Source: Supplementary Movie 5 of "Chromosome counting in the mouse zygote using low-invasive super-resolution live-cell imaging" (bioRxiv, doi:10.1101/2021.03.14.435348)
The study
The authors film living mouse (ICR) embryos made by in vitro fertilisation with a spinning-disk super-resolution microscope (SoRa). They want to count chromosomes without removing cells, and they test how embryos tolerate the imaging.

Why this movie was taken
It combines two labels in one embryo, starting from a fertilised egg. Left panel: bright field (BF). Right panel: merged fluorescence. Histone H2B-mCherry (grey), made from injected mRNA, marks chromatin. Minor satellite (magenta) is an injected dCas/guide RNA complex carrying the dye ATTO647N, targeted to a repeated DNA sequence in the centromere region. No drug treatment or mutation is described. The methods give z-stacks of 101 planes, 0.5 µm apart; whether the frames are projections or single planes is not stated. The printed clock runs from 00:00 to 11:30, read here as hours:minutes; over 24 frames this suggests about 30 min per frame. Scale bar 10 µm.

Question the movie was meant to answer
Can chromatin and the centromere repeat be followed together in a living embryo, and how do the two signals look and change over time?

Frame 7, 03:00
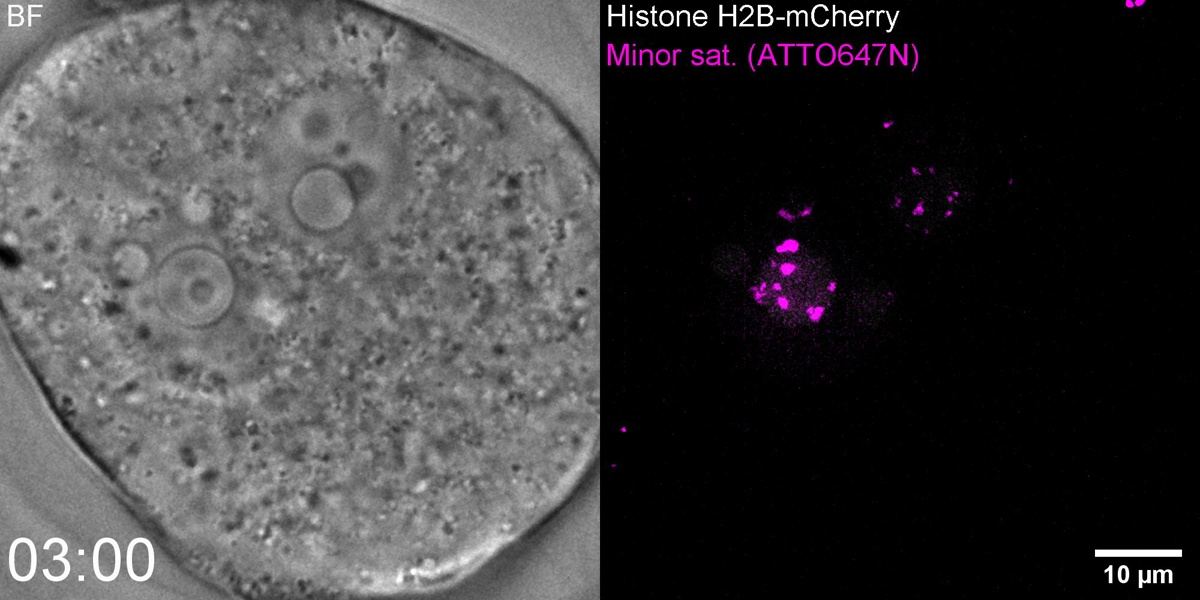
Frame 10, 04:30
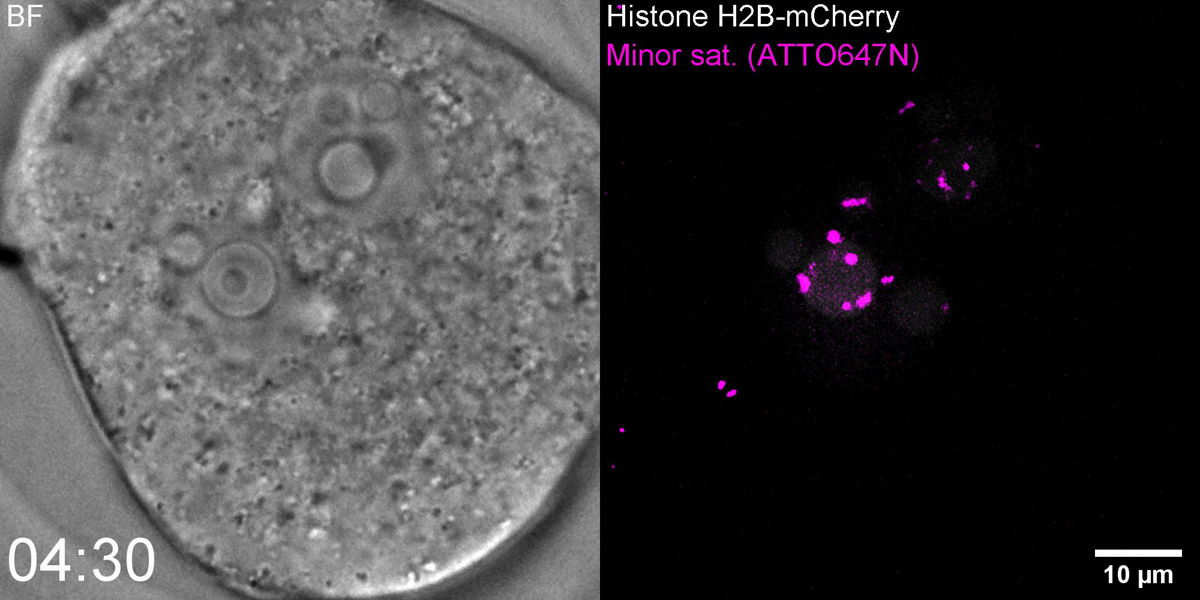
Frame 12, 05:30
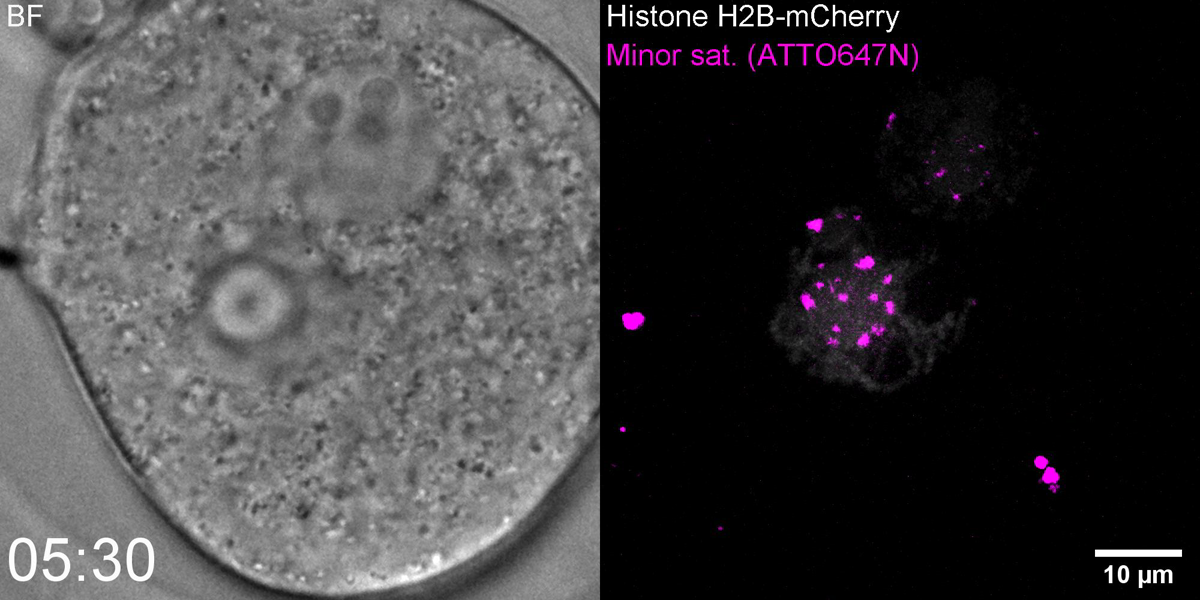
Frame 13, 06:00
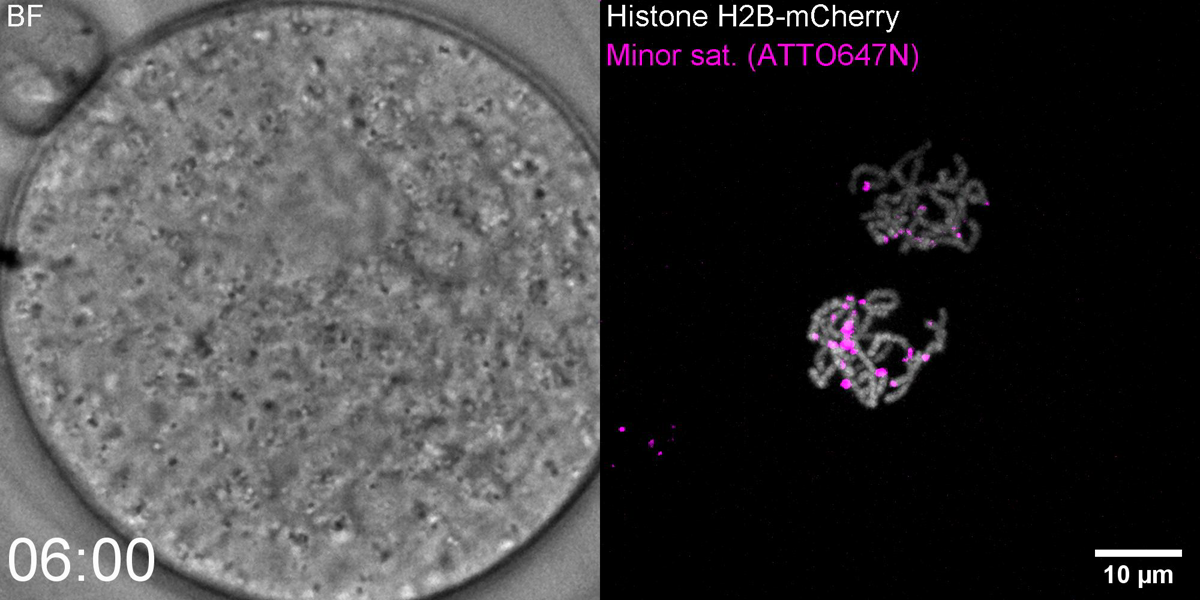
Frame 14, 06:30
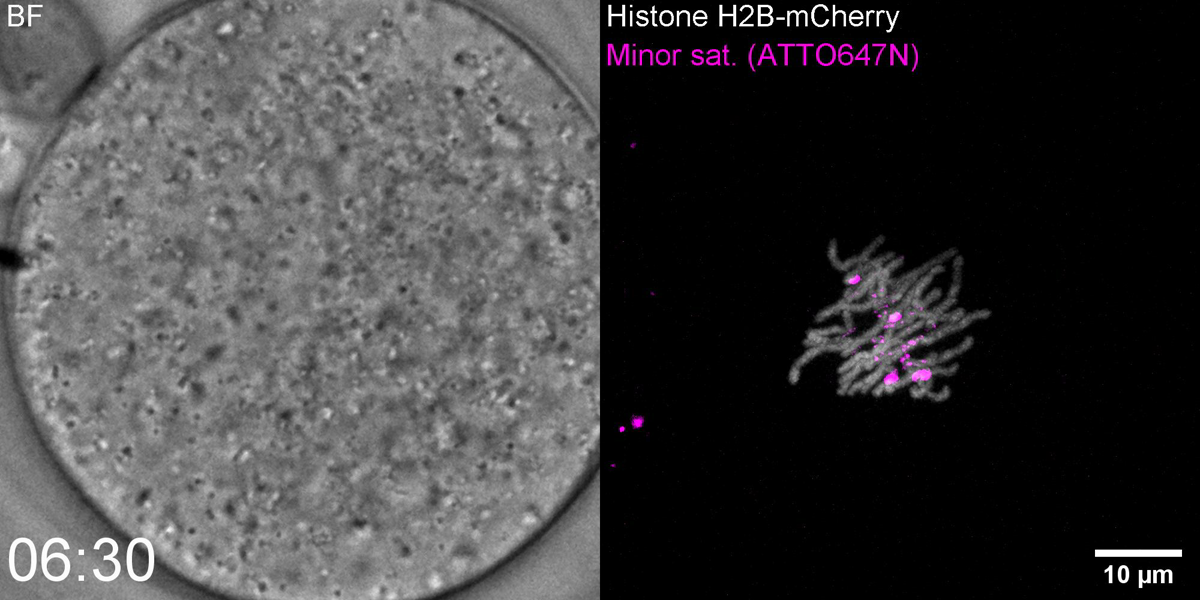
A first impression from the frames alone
H2B-mCherry stays in precursor bodies for hours, then appears on chromatin within about 30-60 minutes, just before mitosis. Seen: from about 01:30 to 05:00 the H2B signal builds up as smooth discs in the precursor bodies, with almost no chromatin pattern. A strand network appears at 05:30 and bright chromosomes at 06:00. Known: H2B can enter chromatin by replication-coupled deposition or by exchange, and nucleoli of other cells can hold excess H2B. Inference: the bodies may buffer histone while deposition is slow (for example after S phase), then release it at prophase. Condensation alone could also make an existing weak chromatin signal visible, so it matters whether total chromatin H2B really jumps.

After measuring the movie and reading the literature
Histone fills nucleolar bodies; chromatin jump fits condensation
In two filmed mouse eggs a fluorescent histone fills the nucleolus-like bodies for hours, and its apparent sudden jump onto chromosomes can be explained, roughly, by dim chromatin packing into a small volume, although a contribution from the bodies was not tested and cannot be excluded.

The tests that would settle this were not possible: raw stacks, free mCherry, a replication reporter and photoconversion of histone in one body are all missing. What follows is from display-scaled frames of two embryos.

A mouse zygote carries two pronuclei with dense nucleolus precursor bodies. The first reader saw tagged H2B collect in these bodies for hours, then appear on chromatin, and suggested storage and release.

The filling is real in 2 of 2 embryos. In the main movie the largest body rises from about 5 to 33 grey levels in frames 1-11, and its neighbour from about 2 to 20. Movie 1, labelled only for H2B, has filled bodies too, so leak from the centromere dye is not needed. Passive sticking of the tagged protein is untested.

The sudden appearance on chromatin does not require release. Nucleoplasm before prophase is dim but above background, 3.6 levels at 05:00 against 0.2, with a third of pixels clipped to zero. Diluting the 06:00 chromosome signal of the strong pronucleus into its earlier nucleoplasm predicts 2.4 levels. This estimate is rough. The bodies hold a comparable amount, so the budget does not exclude them. The displayed panel sum does rise 3.5-fold from 05:00 to 06:00, but it comes from an apparent projection.

Timing is mixed but mostly against release as the trigger. In Movie 1 the chromatin brightens gradually over about an hour. All six tracked bodies are still filled when it is already granular, at frame 27. One frame later, with strands complete, four of six are, including both large ones, which empty at frame 29. Two small bodies fall at frame 28, under poor tracking. In the main movie the largest body is full at 05:30, but one neighbour cannot be found. I put condensation with continuing synthesis at about 70%, release at about 20%.

After mitosis, both daughter nuclei of Movie 1 form solid H2B discs that fade over two to three hours. In the one daughter measured, nuclear growth and an unstable disc finder weaken the numbers. One of two daughters in the main movie looks similar. Whether histone moves back to chromatin is untested.

The text does not mention nucleolar bodies, though Fig. 3B displays them; Fig. S5, linked to this experiment, was not opened. The nearest paper, PMC6165600, reports nucleolar H2B in cancer cells and cites its later dispersal. What remains new is the zygote setting, in two embryos. I rate it a new case of a known kind.

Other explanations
1. Bodies release stored histone to chromatin at prophase, about 20%. For: enough content, neighbour body unaccounted for at frame 12, 2 of 4 small bodies in Movie 1 dimmer at frame 28. Against: chromatin brightens before any of 6 tracked bodies falls, and the largest bodies stay filled. Release after breakdown is untested. 
2. Late rise mainly new synthesis rather than compaction, about 5%: the largest body rises 23.4 to 33.3 from frame 8 to 11, so synthesis contributes; but diffuse signal visibly sharpens into strands. 
3. Focus, drift or display change, about 5%: the embryo moves and the bright-field plane changes, but both pronuclei change together in 2 of 2 embryos. 
Separate question, the disc itself: ATTO550 fills the largest body in Movie 3, so some leak from the other dye in Movie 5 is possible, and passive sticking or cleaved mCherry was not controlled. Movie 1, labelled only for H2B, has the same bodies, so leak is not needed.

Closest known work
Nearest, PMC6165600 (opened in passages): H2B-ECFP in the nucleolus of about 40% of transfected colorectal cancer cells, more mobile there than in chromatin; it cites earlier work that transfected H2B is transiently nucleolar then disperses, integrating or exchanging with chromatin, and suggests storage of excess. Same: tagged excess H2B in nucleoli. Differs: somatic nucleoli, not zygote bodies. What is left as new: the zygote setting and its timing around first mitosis, in two embryos. 
PMC6101414 (opened in passages): zygotes and cloned embryos with H2B-mCherry and EGFP-NPM2, NPM2 being a component of the bodies; H2B inside bodies is not described in the passages read, and its S1 movie was not seen. 
PMC5440048, PMC9283401, PMC8194155 (opened in passages): histone mobility in zygote chromatin; body storage not described in passages read. 
PMC5738438, PMC4997359 (not opened; search openings): nucleoplasmin stores and releases histones. PMC8321678 (not opened): low H3.1/3.2 deposition in one-cell embryos.

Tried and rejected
Small-body tracking in Movie 1 was unreliable once strands crossed (frames 27-29); its adverse values (2 of 4 falling at frame 28) are reported, not discarded. The Movie 1 large body also fell from 36 to 23 (lower quartile) in frames 1-10, long before prophase, so body dimming alone does not mark release. Coefficient of variation of maternal nucleoplasm (0.77-0.99) did not mark condensation. Panel sums rejected as totals because the images behave as projections. Neighbour body could not be matched into frame 12. Movie 1 frames 51-52 are nearly blank. Replication timing cannot be read.

